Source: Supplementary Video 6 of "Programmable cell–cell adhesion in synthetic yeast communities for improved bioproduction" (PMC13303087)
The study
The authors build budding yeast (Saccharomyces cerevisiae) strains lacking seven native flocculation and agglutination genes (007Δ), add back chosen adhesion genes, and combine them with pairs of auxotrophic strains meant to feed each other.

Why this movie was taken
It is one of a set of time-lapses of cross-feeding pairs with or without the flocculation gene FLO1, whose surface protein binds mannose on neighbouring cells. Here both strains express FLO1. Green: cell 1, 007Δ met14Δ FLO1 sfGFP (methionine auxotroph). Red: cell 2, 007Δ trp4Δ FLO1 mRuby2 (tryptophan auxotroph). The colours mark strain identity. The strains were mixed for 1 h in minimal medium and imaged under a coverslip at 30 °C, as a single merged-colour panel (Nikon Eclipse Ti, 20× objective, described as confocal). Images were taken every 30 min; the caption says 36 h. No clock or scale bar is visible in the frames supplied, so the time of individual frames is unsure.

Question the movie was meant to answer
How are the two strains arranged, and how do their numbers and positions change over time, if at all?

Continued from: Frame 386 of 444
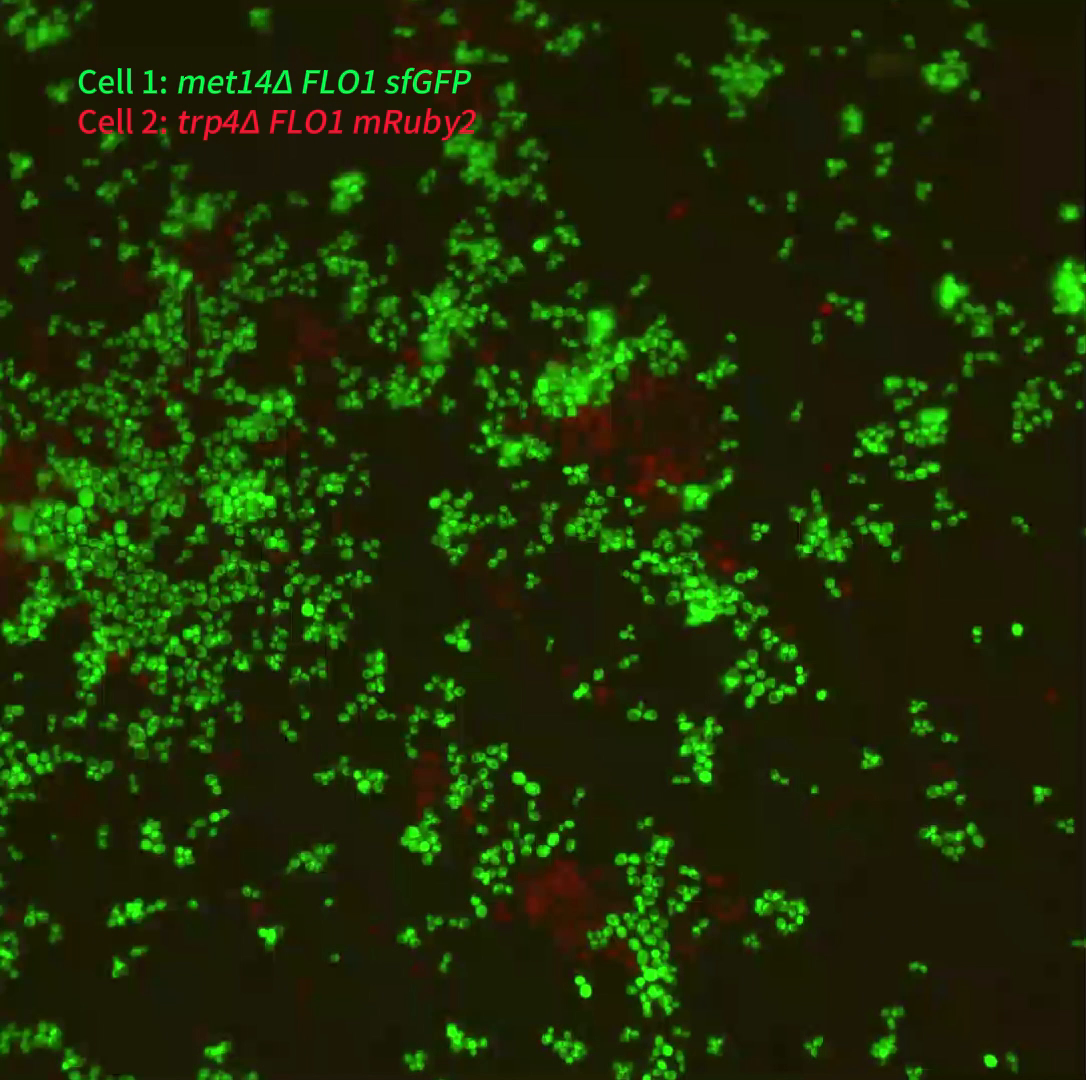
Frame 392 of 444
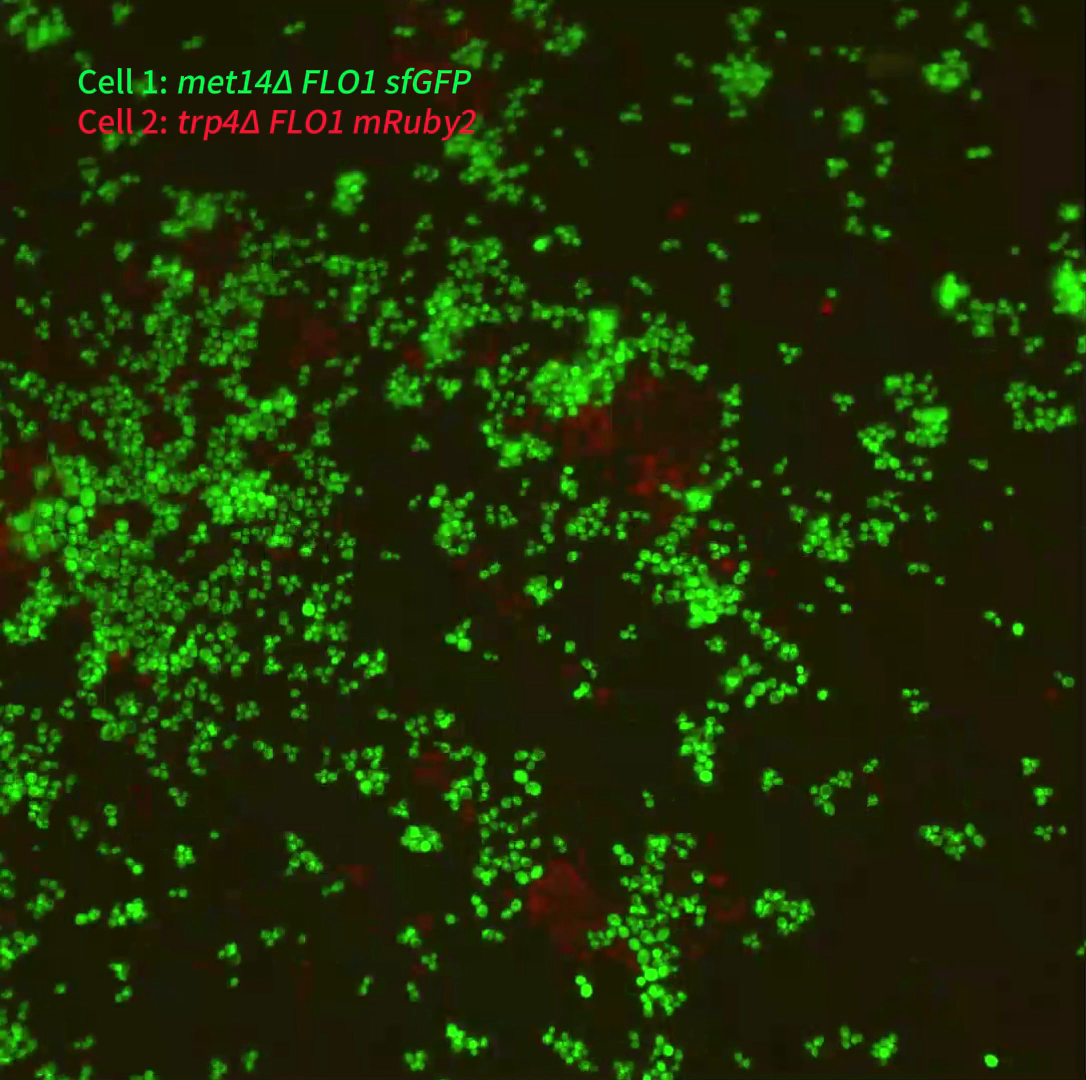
The met14Δ cells reshuffle again within one imaging step (about 30 min), still mostly by exchange. The carpet's lower fringe thickens near the field's edge and its upper part fills in, while many twos to fours below it are replaced and the far-side groups thin. Fluid drift with some division remains the likeliest mix.

The dense met14Δ clusters keep their places, including the bright, blurred ones near the far edge and beside the central trp4Δ sector. Their haze suggests cells piled in layers, where many contacts could hold better than a pair's few. Flo1 could provide these, but so could clonal stacking.

The trp4Δ patches stay put without clear growth. Despite the traffic, met14Δ cells border the lower patch but do not visibly coat it, which argues against strong Flo1 capture, unless the strains lie at different depths. The clump beside the isolated trp4Δ cell has left again, leaving one small met14Δ cell close by; the trp4Δ cell shows no clear division.

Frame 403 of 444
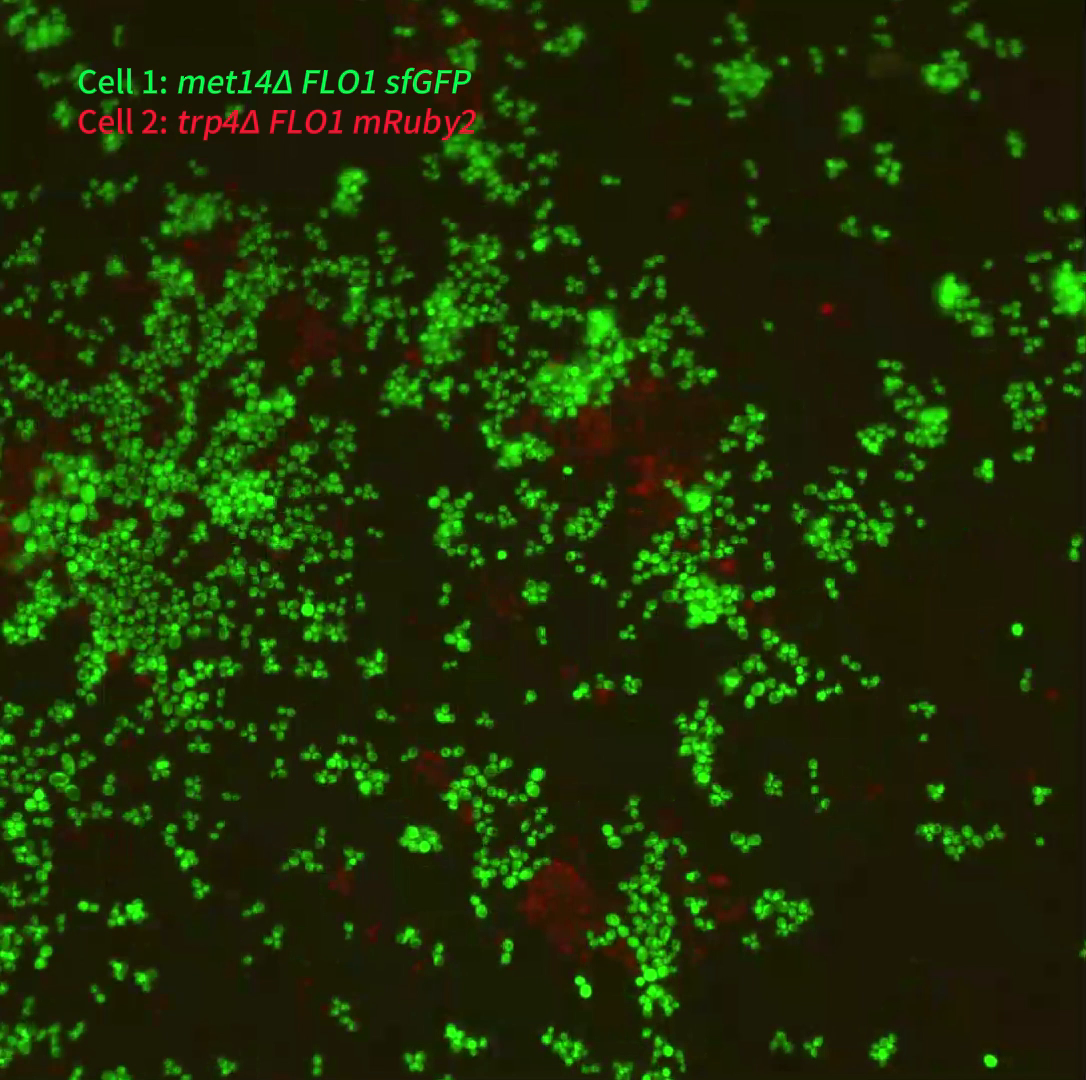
The met14Δ cells exchange neighbours again in a single imaging step (about 30 min) and gain ground below the carpet, where their cover rises by more than a quarter, far too fast for growth to explain. A dense group at the field's edge breaks into a looser scatter and several small clumps are replaced, but more cells arrive than leave, while the carpet's core stays packed. Drift and settling of weakly held cells remain the likeliest causes, with some division hidden within them. One newly visible met14Δ cell is unusually large, with a dim interior; a big vacuole excluding cytosolic sfGFP could explain this, as in old or nutrient-limited yeast.

The hazy, compact met14Δ clusters stay, but so do several bright single met14Δ cells. Many cell contacts are therefore not required to stay put, which weakens my layering argument and favours adhesion to glass for at least some cells.

The lower trp4Δ patch and its met14Δ border persist. The last met14Δ cell beside the isolated, still single trp4Δ cell has left, so Flo1 has again not kept a partner there.

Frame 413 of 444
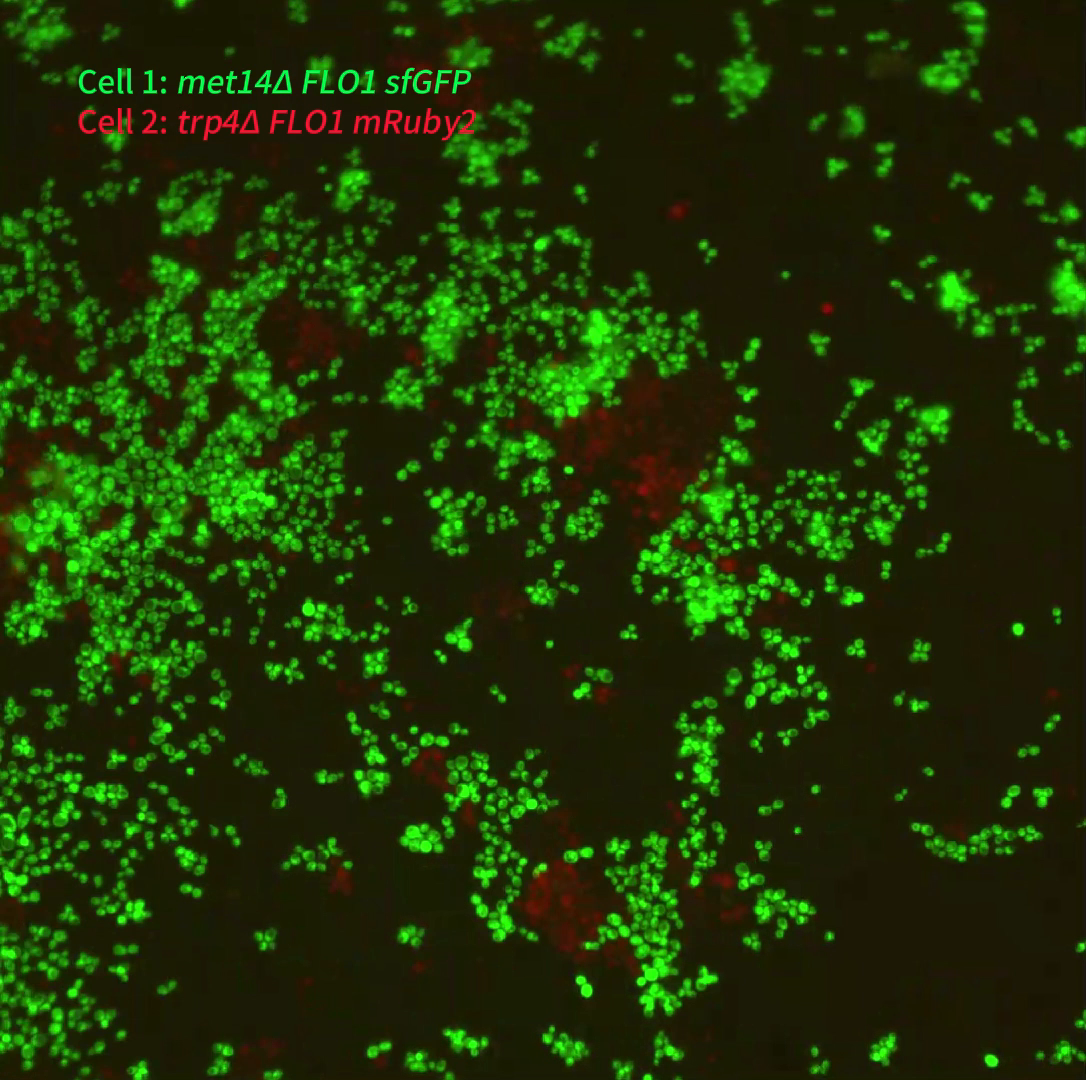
The trp4Δ strain has been gaining ground: its central sector is now a broad granular patch filling much of the space between two met14Δ clusters. Over these three imaging steps (about 1.5 h) it grew by roughly a tenth, and since about 31 h by around half. My repeated reading of "without clear growth" was therefore right only for single steps, which are too short to show it in this sector; spreading or settling of trp4Δ cells could add to division. The trp4Δ area stays nearly free of met14Δ, with the strains meeting at its edge, as expected from clonal expansion rather than like-to-unlike Flo1 binding.

The met14Δ cells keep redistributing. Below the carpet, a loose loop of cells forms and then breaks up, leaving a denser scatter toward the field's edge. Around the lower trp4Δ patch, met14Δ now lines both flanks, and the groups beside the central cluster nearly join, probably through division plus arrivals.

Several bright single met14Δ cells and the compact clusters stay anchored. The isolated trp4Δ cell remains single, with met14Δ close by but not touching.

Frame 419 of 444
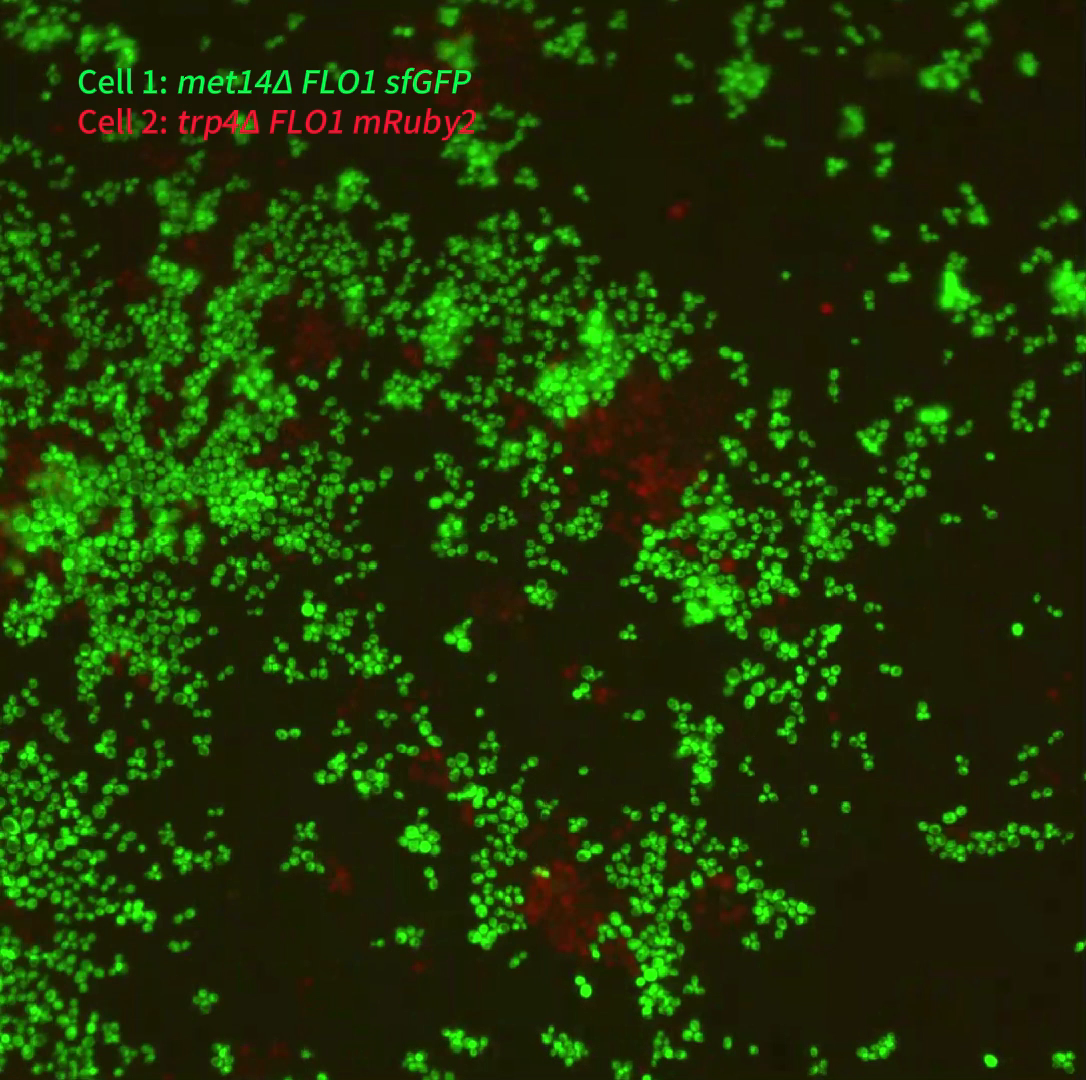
The met14Δ cells redistribute again in a single imaging step (about 30 min), too short for a full division cycle to explain the change. Below the carpet, loose cells clear from the middle ground while a denser band gathers at the field's edge, and the carpet's upper part packs more evenly. Local drift and settling, with some division, remain the likeliest causes.

One loose arrangement holds better: the curved met14Δ chain near the far edge, beside faint trp4Δ signal, largely keeps its place and lengthens slightly. Flo1 bonds could link it, but so could incomplete mother–daughter separation or glass adhesion. A met14Δ cell or pair now overlaps the margin of the lower trp4Δ patch, a possible contact, or simply cells at different depths.

The central trp4Δ sector shows no clear further growth over this short step. The isolated trp4Δ cell is still single, and the met14Δ clump that lay near it has left.

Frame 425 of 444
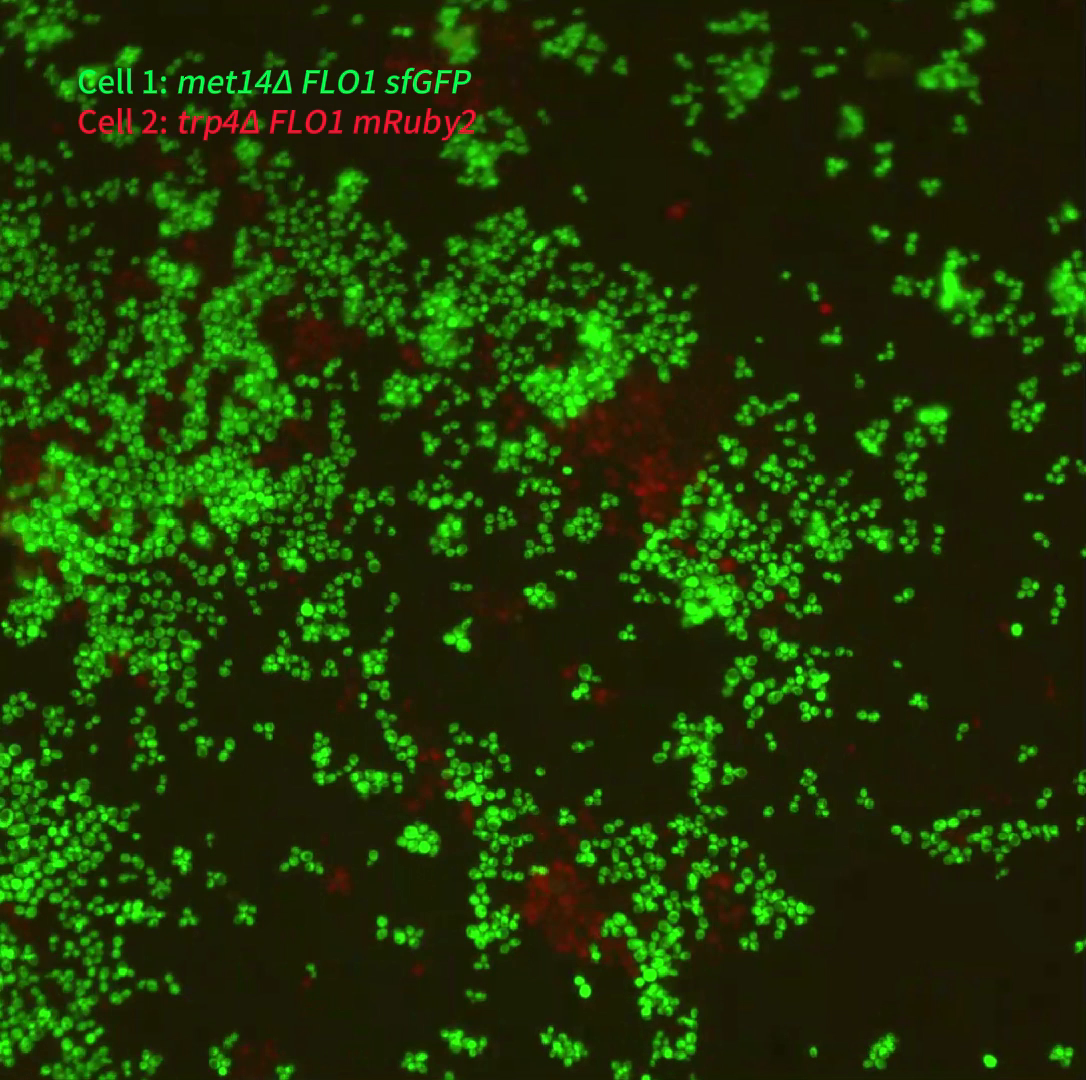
The met14Δ cells reshuffle once more within a single imaging step (about 30 min), mostly by exchange with probably some division. The carpet's flank toward the centre gains cells, the group at the field's edge packs more densely, and several small clumps between them leave or are replaced.

The curved met14Δ chain near the far edge stays in the same area but breaks its single-file line into a broader, looser band. That weakens my suggestion that it was well held: its cells can change neighbours, so any Flo1 links or mother–daughter attachments there are not rigid.

Some contacts do last. The met14Δ cell or pair overlapping the lower trp4Δ patch remains, and a small met14Δ–trp4Δ group between that patch and the centre also keeps its place. Flo1 binding could explain both, as could separate adhesion of each cell to the glass.

The trp4Δ patches show no clear growth in this step. The isolated trp4Δ cell remains single, although met14Δ cells have again come close.

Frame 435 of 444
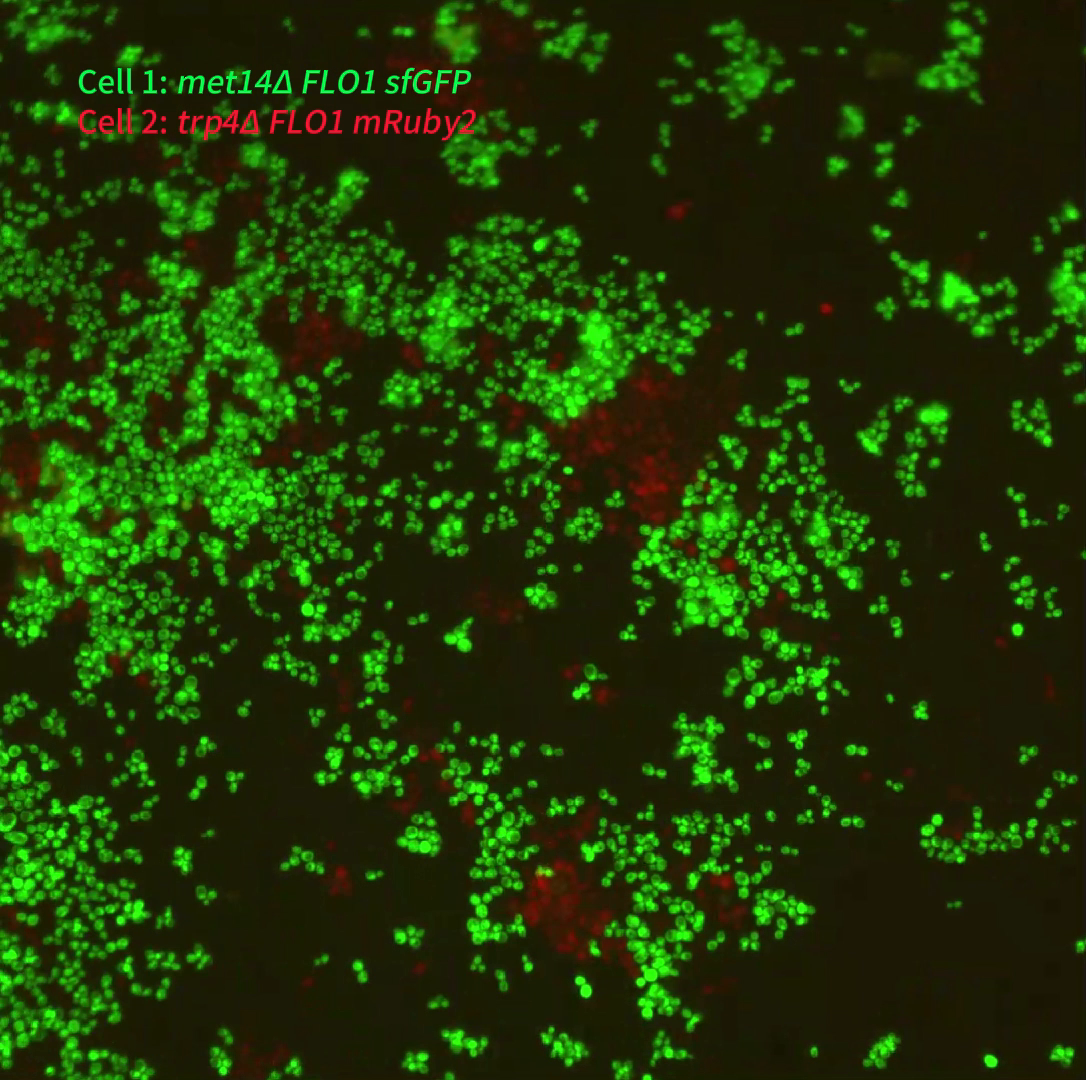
The met14Δ cells still exchange within a single imaging step (about 30 min), but the turnover is fading. Below the carpet only about a sixth of their cover leaves its place, against roughly half per step around 29–32 h, so more cells now stay where they are. Crowding, firmer settling on the glass or accumulating contacts, including Flo1 bonds, could each hold them. The carpet's flank toward the centre fills in further and its lower fringe gains cells, while part of the small-clump population between it and the dense group at the field's edge is swapped. The curved far-side chain loses its end toward the centre and draws into a tighter line, so its cells are still changing neighbours.

Several small met14Δ groups, some only three or four cells, keep both place and shape, as does the small mixed group between the centre and the lower trp4Δ patch. My picture of small clumps as generally transient was therefore too broad: hold varies from group to group. Variable Flo1 display is one possible cause, but uneven glass adhesion fits as well, because bright single met14Δ cells also stay.

The trp4Δ patches keep their places, with any growth slight over so short a step. The isolated trp4Δ cell remains single, and its nearest met14Δ neighbours have left again.

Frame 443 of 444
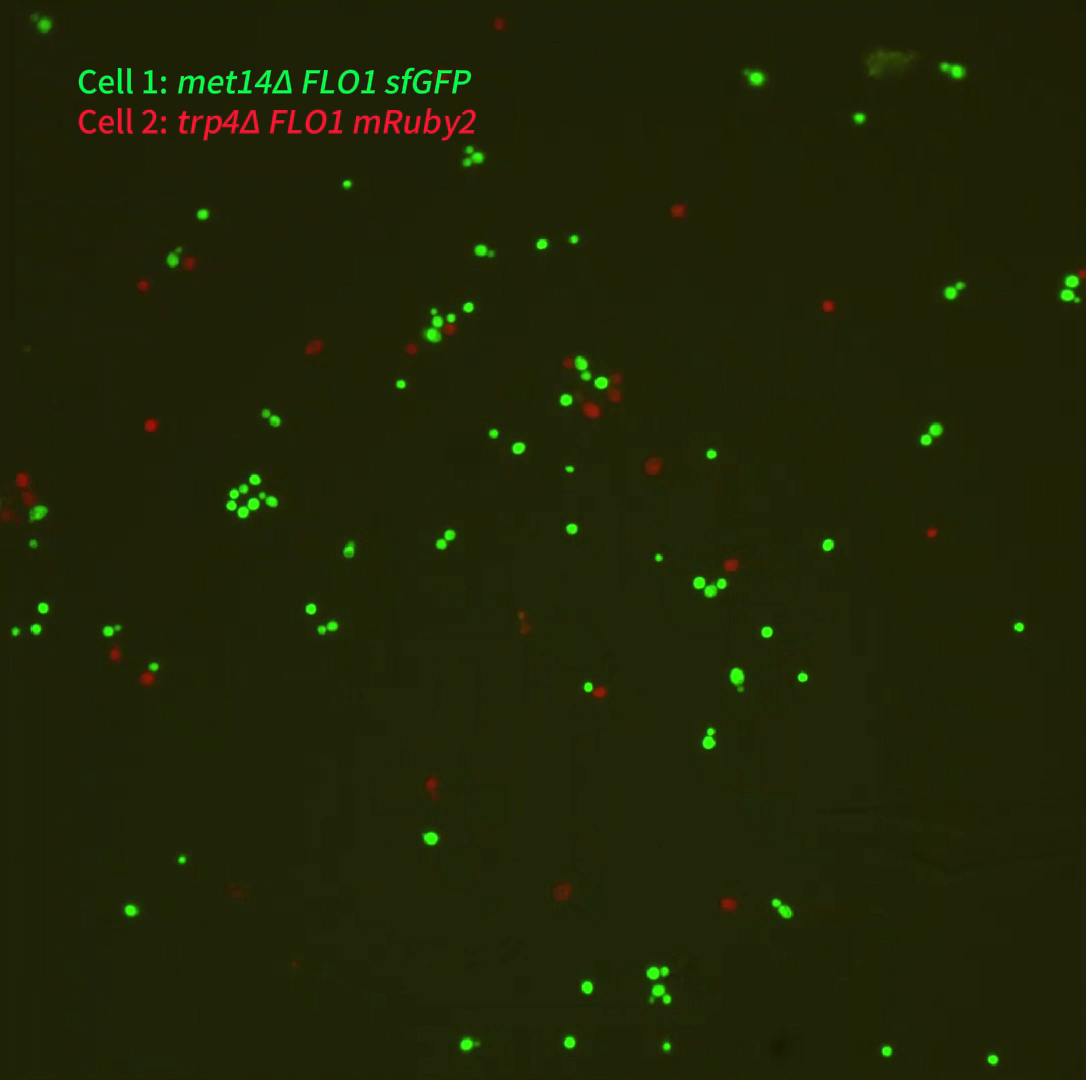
The community has not collapsed or been washed away: the movie has run back to its start, and this image is the one from half an hour in. No biological event separates it from the dense field before. The same founders are back, including the central mixed group and the roughly nine-cell all-met14Δ group, with the first small met14Δ buds just emerging.

The comparison sums up the run. Most of the dense clusters lie where founders sat: the all-met14Δ group became part of the packed carpet, and one or two trp4Δ cells mark the site of the lower patch. Growth in place therefore set much of the layout, with drifting met14Δ cells added. The touching met14Δ–trp4Δ pair left only a small mixed group, so contact did not guarantee strong growth. The isolated trp4Δ cell and several bright met14Δ singles stayed in place, undivided, to the end.

Both strains expanded, met14Δ about twentyfold and trp4Δ roughly eight- to ninefold in visible area, consistent with exchange through shared medium. Faint or stacked cells make both figures rough. Flo1 gave no clear strain mixing; a matched pair without FLO1 is needed to judge its effect.

